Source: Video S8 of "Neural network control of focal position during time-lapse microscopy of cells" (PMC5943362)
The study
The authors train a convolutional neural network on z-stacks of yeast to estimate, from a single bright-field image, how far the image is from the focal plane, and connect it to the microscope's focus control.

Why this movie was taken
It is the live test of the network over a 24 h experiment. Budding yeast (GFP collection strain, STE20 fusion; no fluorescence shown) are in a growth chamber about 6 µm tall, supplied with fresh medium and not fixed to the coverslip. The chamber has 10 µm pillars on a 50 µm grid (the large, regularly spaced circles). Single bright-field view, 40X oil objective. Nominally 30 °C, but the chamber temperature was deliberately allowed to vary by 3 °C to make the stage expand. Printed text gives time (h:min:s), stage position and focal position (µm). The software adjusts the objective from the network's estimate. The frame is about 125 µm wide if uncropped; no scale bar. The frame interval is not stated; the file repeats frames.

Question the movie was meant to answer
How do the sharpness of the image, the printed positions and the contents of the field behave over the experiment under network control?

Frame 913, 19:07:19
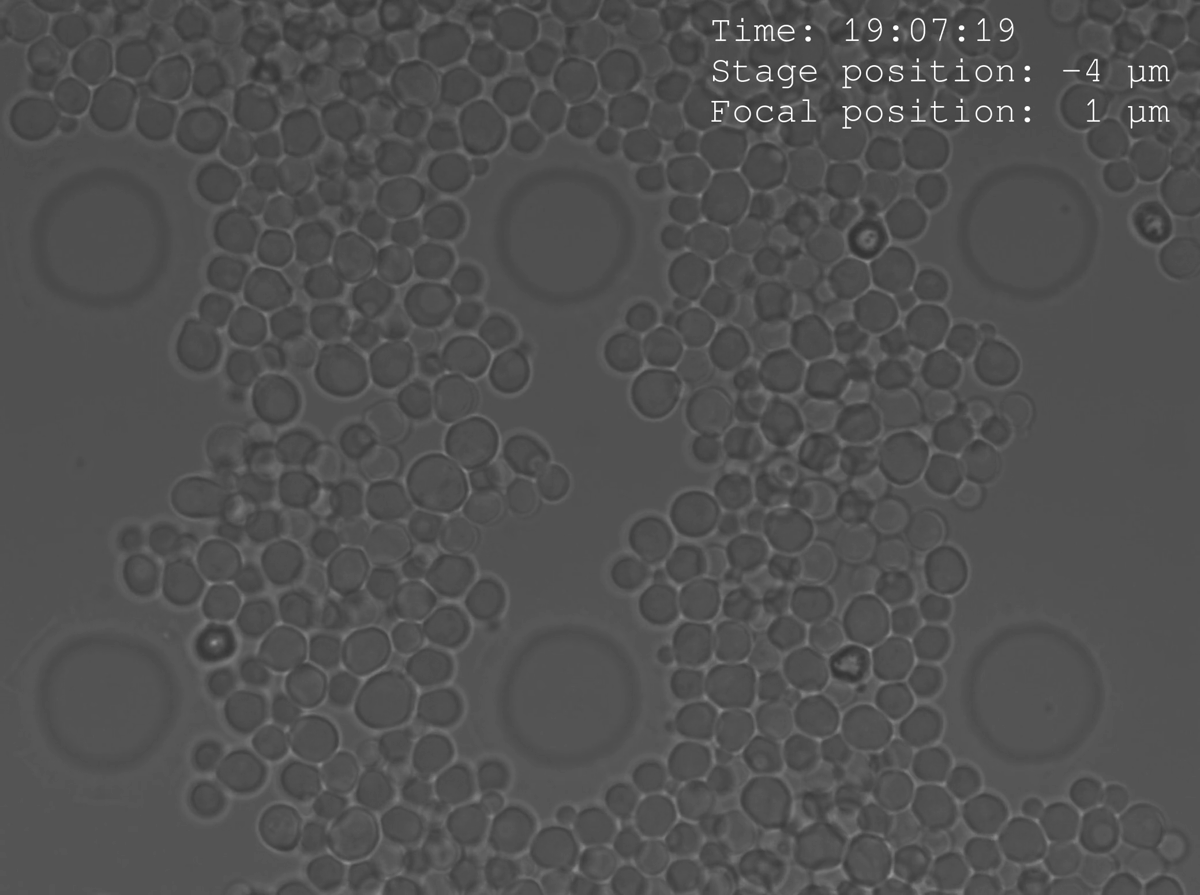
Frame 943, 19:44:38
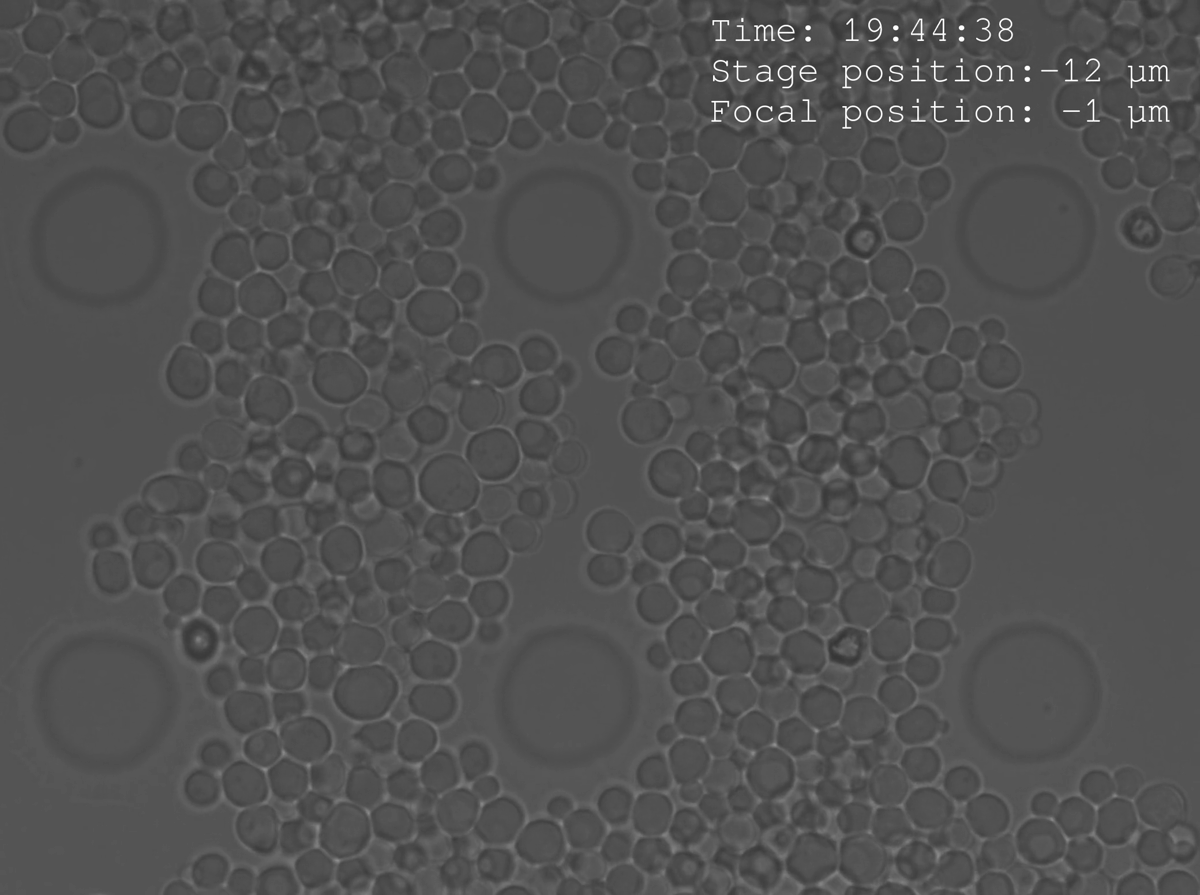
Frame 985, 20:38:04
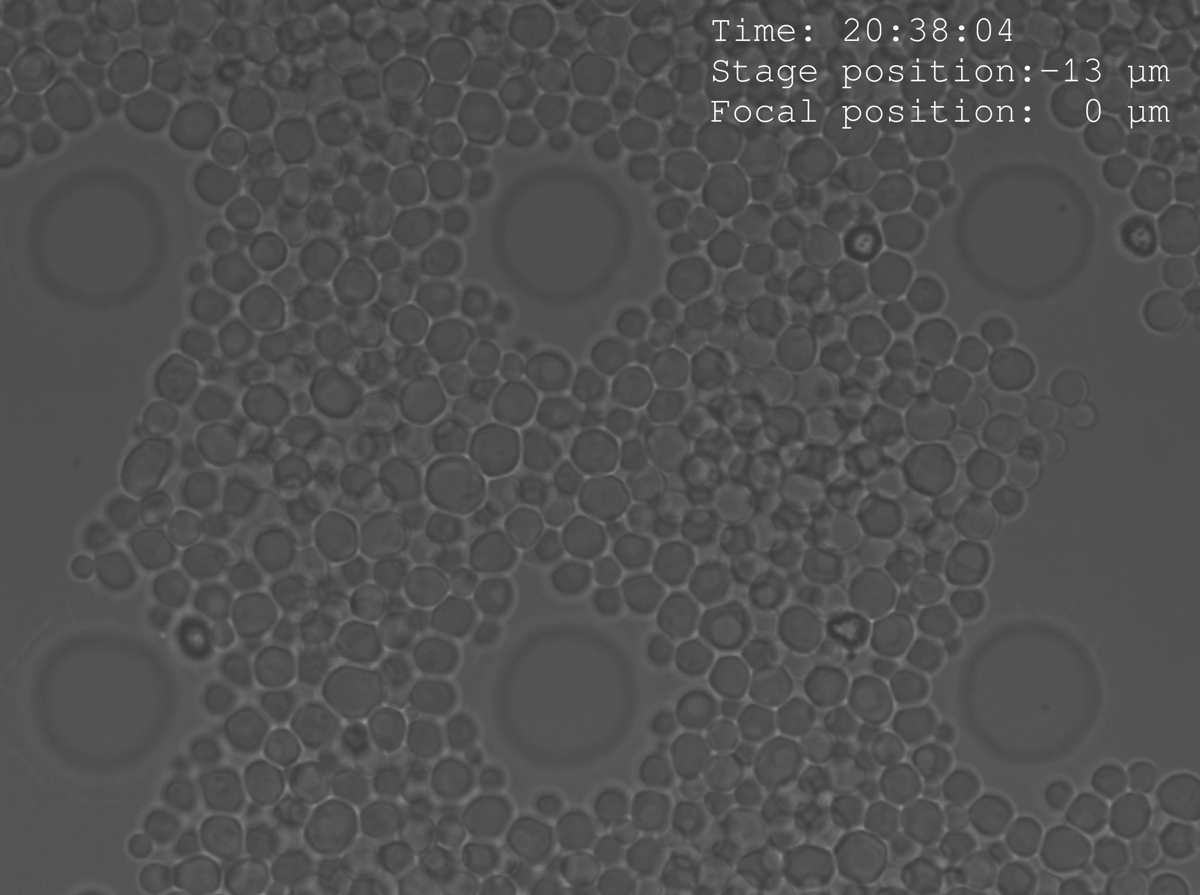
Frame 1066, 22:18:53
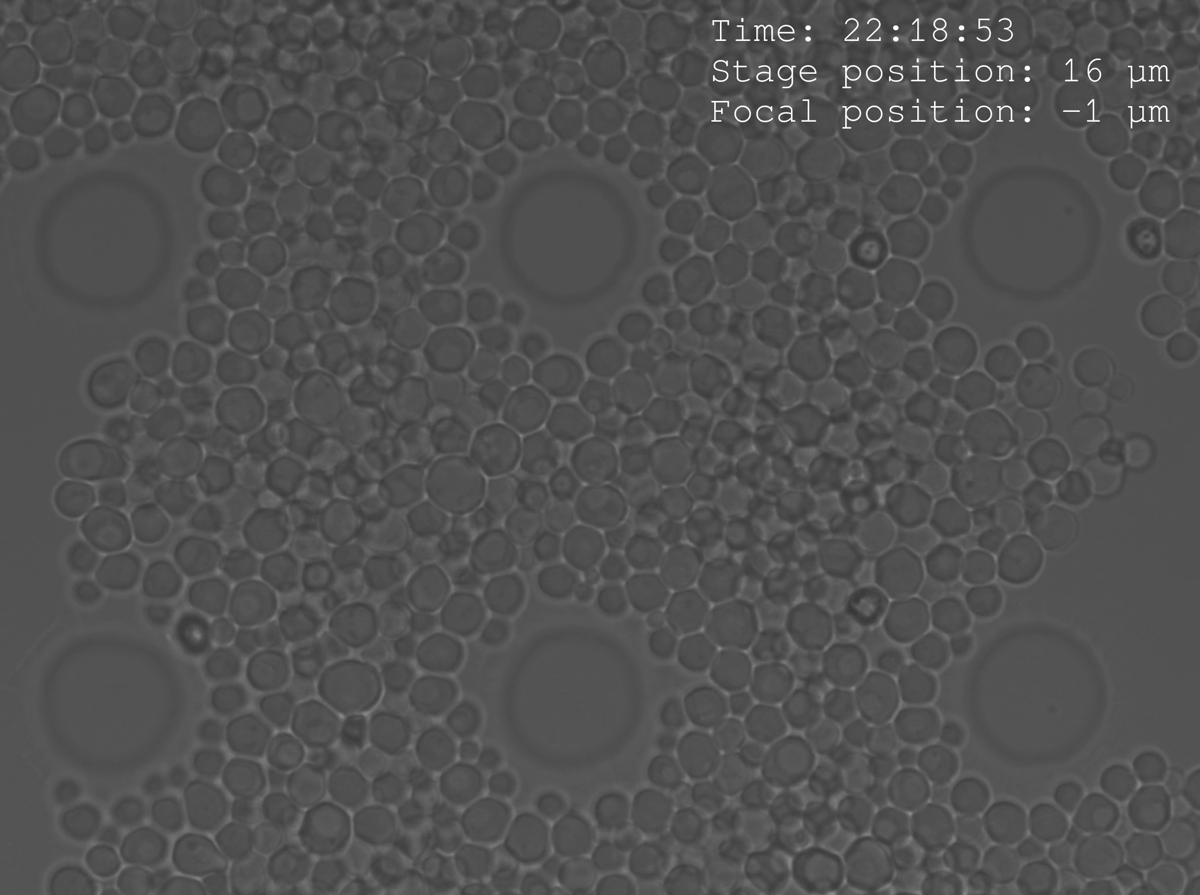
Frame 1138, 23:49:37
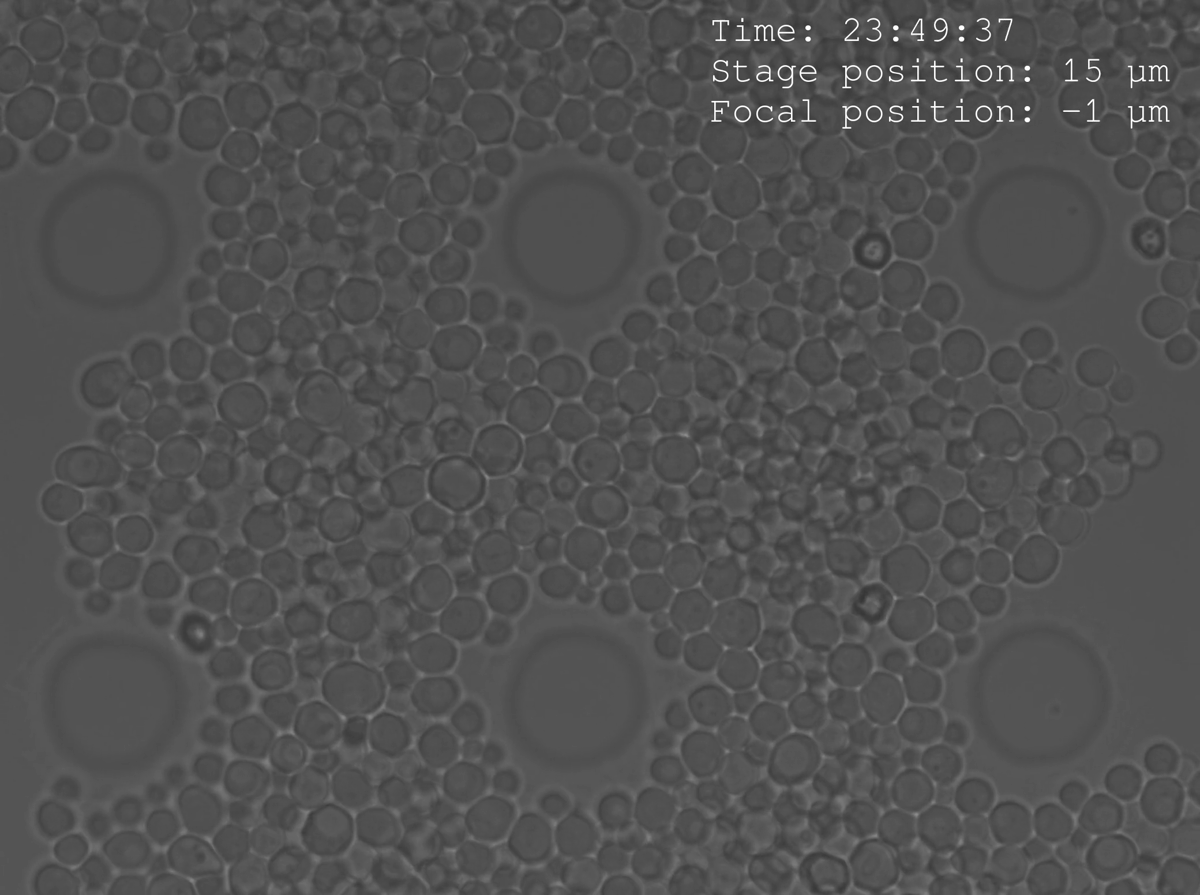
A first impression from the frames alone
The whole crowd nearly stops growing and rearranging while free space remains. Seen: interior neighbourhoods stop reshuffling from about 20:50 to 21:50. The left front advances about 7 µm before 22:18 and only about 1 µm in the last 90 min. Both columns quiet down together, and open space remains on both flanks. The slowdown starts before the large stage rise (21:40) but after about an hour at the lowest stage readings (-10 to -14 µm), and movement does not resume when stage position rises to 15-22 µm. Inference: division slowed through local nutrient depletion, compression or a temperature shift. A jammed crowd with open edges would be expected to keep leaking outward.

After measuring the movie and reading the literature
Crowded yeast nearly stop growing beside free space
In the last two hours of a 24-hour recording, a crowd of yeast almost stopped moving and none of 30 followed edge cells made a new bud although there was open space beside it; the chamber had by then warmed back to about 31 °C, so cold was not keeping the cells stopped, and running short of nutrients is the likeliest but untested reason.

What could not be tested comes first: nutrients, medium flow, pressure and cell-cycle state were not measured, there is one movie with one field, and two attempts to judge flow from drifting objects failed. The cause is therefore inferred.

What is seen is clear. With lateral drift removed using the pillars and duplicates excluded, 36 of 267 image blocks were still over 20 minutes at frame 933, 203 of 292 at frame 1029, and 294 of 298 at frame 1101. The same kind of measurement detects vigorous shuffling in every window from 11 to 20 h. Movement begins to fall at about 20.5 h and is near its floor by 22-22.5 h. Both free fronts slow, from about 4.9 to 0.7 µm/h on the left and from 4.8 to 0.35 µm/h on the right.

This is not only a traffic jam. Among 30 followed cells on three edges, none made a new bud from frame 1045 to 1137, 1.9 h. In an equal window earlier, at least three buds appeared and at least three enlarged in the same places. These are unblinded counts by eye. One of the 30 looks somewhat larger at the end, a cell behind the left front rises into focus, covered area still creeps up about 2%, and the right front is slower to stop. "Nearly" is the right word, and the budding statement covers only those edge cells.

The first reader could not settle temperature. Supplementary Fig. S4 logs about 29.2 °C, then 28-28.5 °C between about 19.2 and 21.7 h, then 30-31 °C. Motion was nearly unchanged in the first hour of cooling and lowest after rewarming. A small fall in temperature is thus an unlikely main cause, although a delayed effect is not excluded.

Pressure fits poorly at open edges, and hidden growth fits poorly with the unchanged texture. Supply falling below demand is the best remaining account, at about 0.6. Interior blocks quieted about 30 minutes before edges, as depletion might give, but geometry could also do this. Vacuoles look large late, but some are large before the slowdown too. Methods say fresh medium was supplied throughout, which counts against it unless local supply was inadequate or failed. Light stress or an accumulated product remain untested.

The paper does not report the slowdown. The nearest opened paper, PMC6624017, already shows non-growing zones in nutrient-limited yeast sheets. What is left is a well-documented but probably ordinary case.

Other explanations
Temperature (about 0.08 as main cause): logged about 29.2 °C, then 28-28.5 °C at about 19.2-21.7 h, then 30-31 °C from about 21.8 h. FOR: cooling precedes the slowdown, and a delayed effect cannot be excluded. AGAINST: motion is nearly unchanged in the first hour of cooling (0.84 to 0.78 µm per 30 min) and reaches its floor after rewarming.
Growth-induced pressure or jamming (about 0.12): FOR: dense, partly layered cells in a 6 µm chamber; pressure slows confined yeast. AGAINST: open flanks, and 0 of 30 edge cells budded. Pressure unmeasured; it may still act in the interior.
Hidden-layer growth (about 0.04): AGAINST: texture stays correlated at 0.94 over 30 min, layered areas included. One cell rising into focus at the left shows that layers do still shift slightly.
Cumulative light stress or an accumulated product (about 0.14): no test available.
Focus, drift or duplicate-frame artefact (about 0.02): excluded by registration, unique frames and resolved cells.

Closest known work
Nearest: PMC6624017 (opened at passages): yeast monolayers in chambers fed from one side form glucose gradients; cells beyond about 400 µm do not move, grow or divide. Same: dense confined yeast sheet with consumption-limited growth. Differs: steady spatial boundary with a glucose readout; here a stop in time over one 125 µm field including edges, with no nutrient measure.
PMC8594939 (opened at passages): microfluidic tracking of yeast through natural nutrient exhaustion into quiescence. Same: proliferation stops as medium is depleted. Differs: intentional medium recirculation, pH reporters.
PMC11809470 (opened at passages): growth-induced pressure in confined yeast. Differs: pressure builds only after the closed space is filled.
Left as new: only that this movie contains such a near-arrest at open edges, with timing relative to the logged temperature.

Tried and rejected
Registration attempts in checks (no output) and 10 (clipped search) replaced by a check. Hole-filled area steps at about 18.5 h and unfilled area at 17.6-18.1 h: not main evidence. Left/right front at 17.6 h mis-segmented. Divergence fits noisy and biased toward static matches; same direction only. Block-wise onset map dominated by focus jitter. Fitted radii before about frame 1009 unstable. Drifting-object tests uninterpretable. Area plateau at 5-9 h, after a fall in temperature from about 31 to 30 °C, coincides with visible loss of cells from a cluster; it neither supports nor rules out a temperature effect.

